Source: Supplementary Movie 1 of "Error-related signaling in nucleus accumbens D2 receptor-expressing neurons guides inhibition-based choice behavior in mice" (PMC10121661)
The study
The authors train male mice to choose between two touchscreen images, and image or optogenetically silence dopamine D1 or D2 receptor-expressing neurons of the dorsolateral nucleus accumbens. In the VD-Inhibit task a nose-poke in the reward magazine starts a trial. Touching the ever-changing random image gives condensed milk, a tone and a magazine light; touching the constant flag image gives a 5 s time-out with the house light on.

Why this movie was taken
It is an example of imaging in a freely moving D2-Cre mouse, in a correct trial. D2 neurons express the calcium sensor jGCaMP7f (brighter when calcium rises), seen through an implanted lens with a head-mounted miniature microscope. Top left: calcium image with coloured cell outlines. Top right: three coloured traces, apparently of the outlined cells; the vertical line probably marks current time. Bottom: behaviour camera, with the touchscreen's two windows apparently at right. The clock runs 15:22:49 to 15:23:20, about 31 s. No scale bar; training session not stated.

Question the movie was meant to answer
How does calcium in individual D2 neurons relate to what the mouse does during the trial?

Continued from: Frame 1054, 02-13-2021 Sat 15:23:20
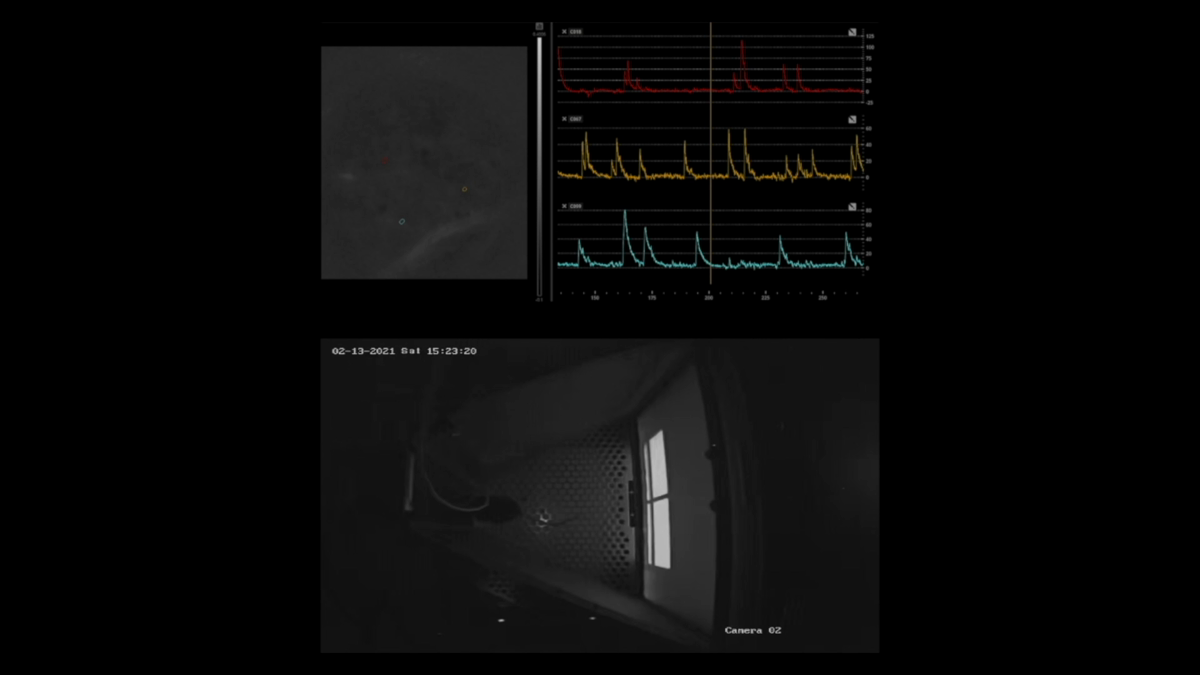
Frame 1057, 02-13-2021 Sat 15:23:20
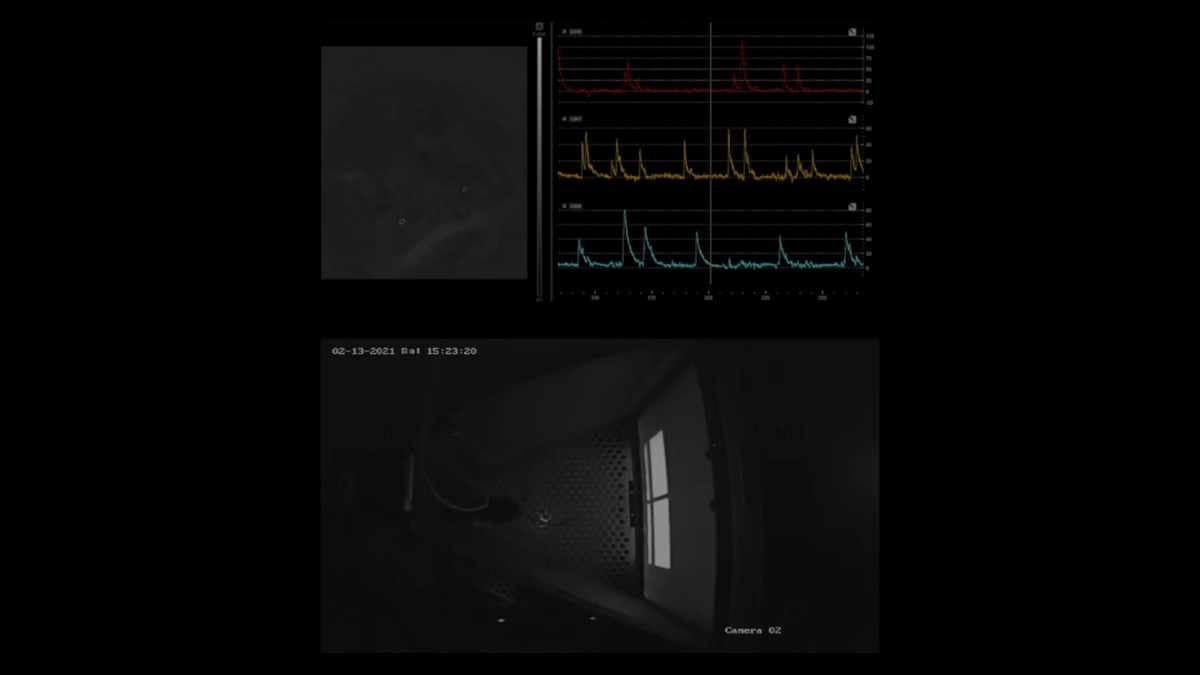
The D2 neurons and the mouse show no visible biological change in these last few frames. The lone cell beyond the first outlined neuron becomes harder to pick out, but the curved structure, traces and touchscreen dim with it as the clip fades out, so this says nothing about how fast its calcium is being cleared. The three outlined neurons remain at baseline and the mouse keeps its place at the magazine.

The trial therefore ends with the D2 population mostly quiet but still able to fire. In this movie, different subsets burst in turn during the pause after the images appear, the turn and approach, the move between the images and the correct touch, then mostly fall silent during presumed collection. This suggests changing synaptic drive to particular cells rather than one uniform D2 signal, but a single correct trial cannot separate choice from movement, or show how these neurons respond to an error.

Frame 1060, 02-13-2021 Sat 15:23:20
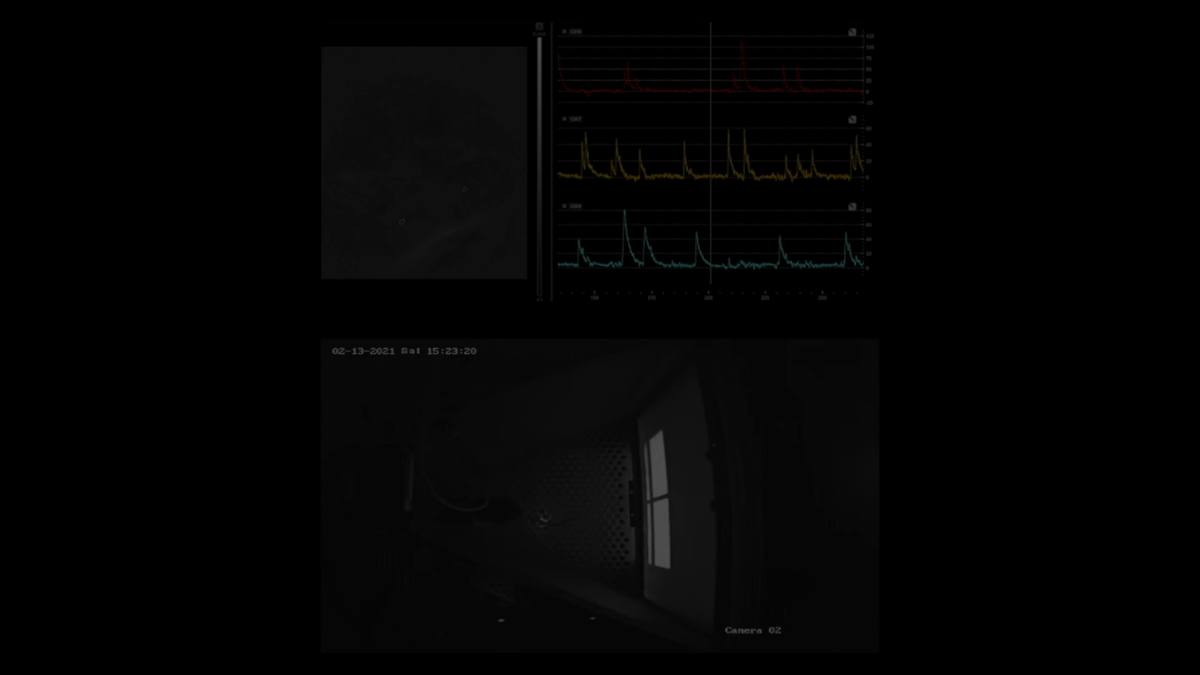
The D2 neurons and the mouse show no visible biological change as the clip ends. The three outlined neurons remain at baseline and the mouse keeps its place at the magazine. The lone active cell beyond the first outlined neuron can no longer be told from its surroundings, but the whole picture fades with it, so we cannot say whether its spiking has stopped or its calcium has been cleared.

The movie therefore leaves the mouse still at the reward site, with the outlined neurons between bursts. What ends their silence, whether renewed glutamate drive on leaving the magazine, the next trial or a change in dopamine, lies beyond the recorded behaviour.

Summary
D2 neurons stay quiet until converging excitatory input makes them fire; calcium then enters and jGCaMP7f brightens, fading to half in roughly one to two seconds as calcium is cleared. In this trial, different small subsets start firing at successive steps. An early glow fades by 15:22:53, and the population is quiet when the images come on (15:22:54). About 2.3 s later (15:22:57), a group including the second outlined neuron bursts while the mouse pauses almost still outside the magazine. Two other cells follow at 15:22:58–15:23:00 as it turns, and scattered cells join from 15:23:01, before and during the run to the screen. Another group lights up at 15:23:05 as the mouse leaves the first window for the second. Around the correct touch (15:23:07–08), the third outlined neuron and several others burst, mostly fading as it runs to the magazine, where two further cells flash on arrival (15:23:10). The population then stays quiet during presumed drinking, except for one cell at 15:23:19. The first outlined neuron never fires in this trial. Changing glutamate drive probably selects each subset; dopamine's contribution is unmeasured.

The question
Partly. Individual D2 neurons fire briefly and at different steps of the trial, rather than together throughout it. The second outlined neuron bursts about two seconds after the images appear, the third about a fifth of a second after the reward lamp comes on, and the first not at all. Activity is sparse during collection (15:23:14). In the companion error trial of the same cells, starting 12 s later, the second neuron again bursts after the images appear (about 3.5 s), the third stays silent, and the first fires modestly before the run and then most strongly about two seconds after the house light signals the error. That fits outcome-dependent firing, but it is one trial of each kind: touch, tone, light and preparation to leave overlap, and stillness accompanies reward. Latencies are provisional: the trace axis advances about 1 unit per 2 clock seconds within each clip but only about 3 units over the 12 s between them, so calcium and behaviour may be misaligned by several seconds.

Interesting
1. Active subsets start one after another, although their slow calcium decays overlap, and at least one cell bursts at two steps (the turn and the run). Separate inputs could recruit each group, or active D2 neurons could inhibit neighbours through the collaterals known from striatal slices (PMC8445048). The staggered onsets are clear; their cause is a guess. Tracking all cells over many trials would test whether the order repeats, and blocking local GABA release from D2 neurons whether collaterals shape it.

2. One cell fires at 15:23:19 after prolonged silence, while the mouse is still at the magazine. It is a neighbour of the cell that flashed on arrival, not the same one. It could signal the end of drinking, renewed expectation or spontaneous firing. The burst is fairly certain, its meaning very uncertain. Lick detection and varied milk volumes would separate these.

3. The whole population is far more active after the companion trial's error than at any time here, peaking about half a second after the 5 s house light goes off. A dopamine dip releasing D2 neurons could contribute, but movement, light offset or the end of the time-out could too. The difference is clear in these two trials; its cause is a guess. Dopamine recording, and unrewarded trials without house light, would separate them.

